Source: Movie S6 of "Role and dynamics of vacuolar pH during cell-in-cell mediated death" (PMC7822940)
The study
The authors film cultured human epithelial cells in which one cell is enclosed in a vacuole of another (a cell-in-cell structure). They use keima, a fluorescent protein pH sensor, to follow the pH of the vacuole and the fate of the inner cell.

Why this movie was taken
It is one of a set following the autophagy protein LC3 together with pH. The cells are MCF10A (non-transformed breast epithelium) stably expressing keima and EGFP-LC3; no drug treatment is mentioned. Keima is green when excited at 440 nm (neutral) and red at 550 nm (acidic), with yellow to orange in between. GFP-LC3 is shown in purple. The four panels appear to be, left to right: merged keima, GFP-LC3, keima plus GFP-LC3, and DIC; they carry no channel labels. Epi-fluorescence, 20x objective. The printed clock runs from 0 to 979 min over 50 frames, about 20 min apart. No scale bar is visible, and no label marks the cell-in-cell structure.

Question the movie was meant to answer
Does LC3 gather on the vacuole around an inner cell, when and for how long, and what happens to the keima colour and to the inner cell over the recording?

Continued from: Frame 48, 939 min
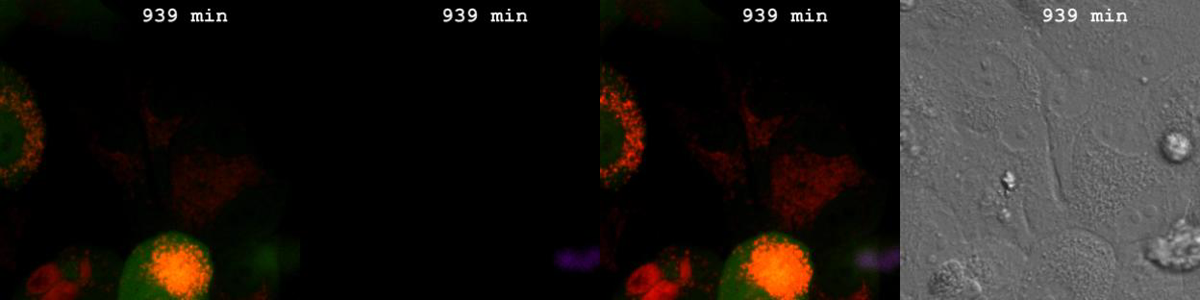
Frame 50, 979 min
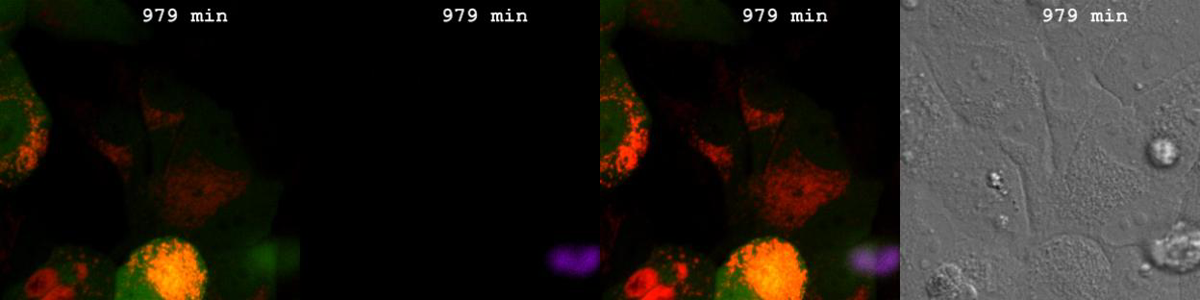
The two outcomes hold to the end of the recording. The two escaped cells and their former host stay spread as three neighbours with seams between them, and acidic keima puncta still cup each escaped cell's neutral, nucleus-like disc. The shared brightening of neutral and acidic-excitation signals runs across the whole field, so it is not a pH change.

In the neighbour whose inner cell died, the large compartments stay strongly acidic while the surrounding host cytosol stays neutral, so the acid remains contained by membrane. An elongated acidic satellite has become a small round one by 959 min. This could be the vacuole breaking up as digestion proceeds, as in other entotic hosts, but no division is visible.

No LC3 ring was seen on either vacuole in this interval. By now EGFP-LC3 is detectable only in the defocused rounded cell, so brief or faint recruitment remains possible, and this movie cannot time LC3 against acidification.

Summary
In entosis, a host cell holds a living neighbour in a vacuole. From other work, LC3 joins that membrane before lysosomes acidify it and digest the inner cell; otherwise the inner cell can survive, divide or leave (PMC9102690). Here, the keima-bright sphere only touched and crossed its neighbour. It blebbed around 179 min, separated by 219 min and was never visibly enclosed.

The initially LC3-rich cell became the best host candidate. It held a broad disc early, sharply outlined by 139 min, in which a partition appeared around 259–299 min. From then on it probably held two inner cells. A keima-poor lumen opened by 459 min and was clear at 619 min. Both inner cells stayed mostly neutral, with acidic-excitation clusters that were probably their own lysosomes. The lumen collapsed between 719 and 739 min. One cell flattened out by about 799 min, and by 839 min two flat cells, each with a nucleus, lay beside the host, consistent with live escape of both.

A neighbouring granular cell probably took in a rounded cell that had settled on it, between about 319 and 419 min. That body stayed mostly neutral until 799 min, shrank by 819 min, collapsed by 839 min and was strongly acidic by 859 min, suggesting death and digestion.

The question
The movie answers this partly. I saw no continuous LC3 rim on either vacuole, so it gives no onset or duration for recruitment. At 99–179 min, LC3 puncta formed a broken band just outside the disc in the main host, among host granules. Displaced autophagosomes fit better, but partial recruitment is possible. LC3 in this host then fell steadily and was almost undetectable by about 319 min, while keima fell much less. The second host had almost none throughout, so its vacuole could not report recruitment. The companion Movie S4 shows LC3 around an inner cell and later around its fragments, in a host with more visible LC3.

The pH and fate are clearer. The main inner cells stayed mostly neutral and probably escaped (739–839 min, still spread at 979 min). The second inner cell was neutral while it shrank and collapsed (819–839 min) and acidic one frame later. Some time points are dim across the whole field, with neutral signal falling most; redder looks at those times (39, 599, 799 min) are not acidification.

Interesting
1. Two cells seem to have left one vacuole. The inner cell may have divided inside it, which is reported for under 1% of inner cells in MCF10A (PMC9102690), or two cells may have been there from the start. Confidence in two cells is fairly high; in division, low. A chromatin marker would separate these.

2. The lumen collapsed just before release, leaving keima-free holes in the host cytoplasm. The vacuole may have shed fluid in vesicles, or opened and leaked. Vesicle shedding is somewhat favoured; a link to escape is a guess. A membrane marker and a fluid dye loaded into the vacuole, imaged in three dimensions, would test it.

3. In the neighbour, structural collapse preceded strong acidification by 20 min or less. An inner cell in Movie S4 likewise shrinks and fragments while neutral before its fragments turn acidic. I am fairly confident in the order, but not in cause; slight early acidification may have gone undetected. Frames every minute with a death dye and LAMP1 would order the events, and V-ATPase inhibition would test whether acid is needed for collapse.

4. The host's lysosomes curved around the main vacuole at 739–799 min without visible acid delivery. The membrane may not have been competent to fuse, or the lysosomes may simply have been displaced. Confidence is low. Tracking LAMP1 with a vacuole-membrane marker, with and without disrupting microtubules, would test docking and fusion.

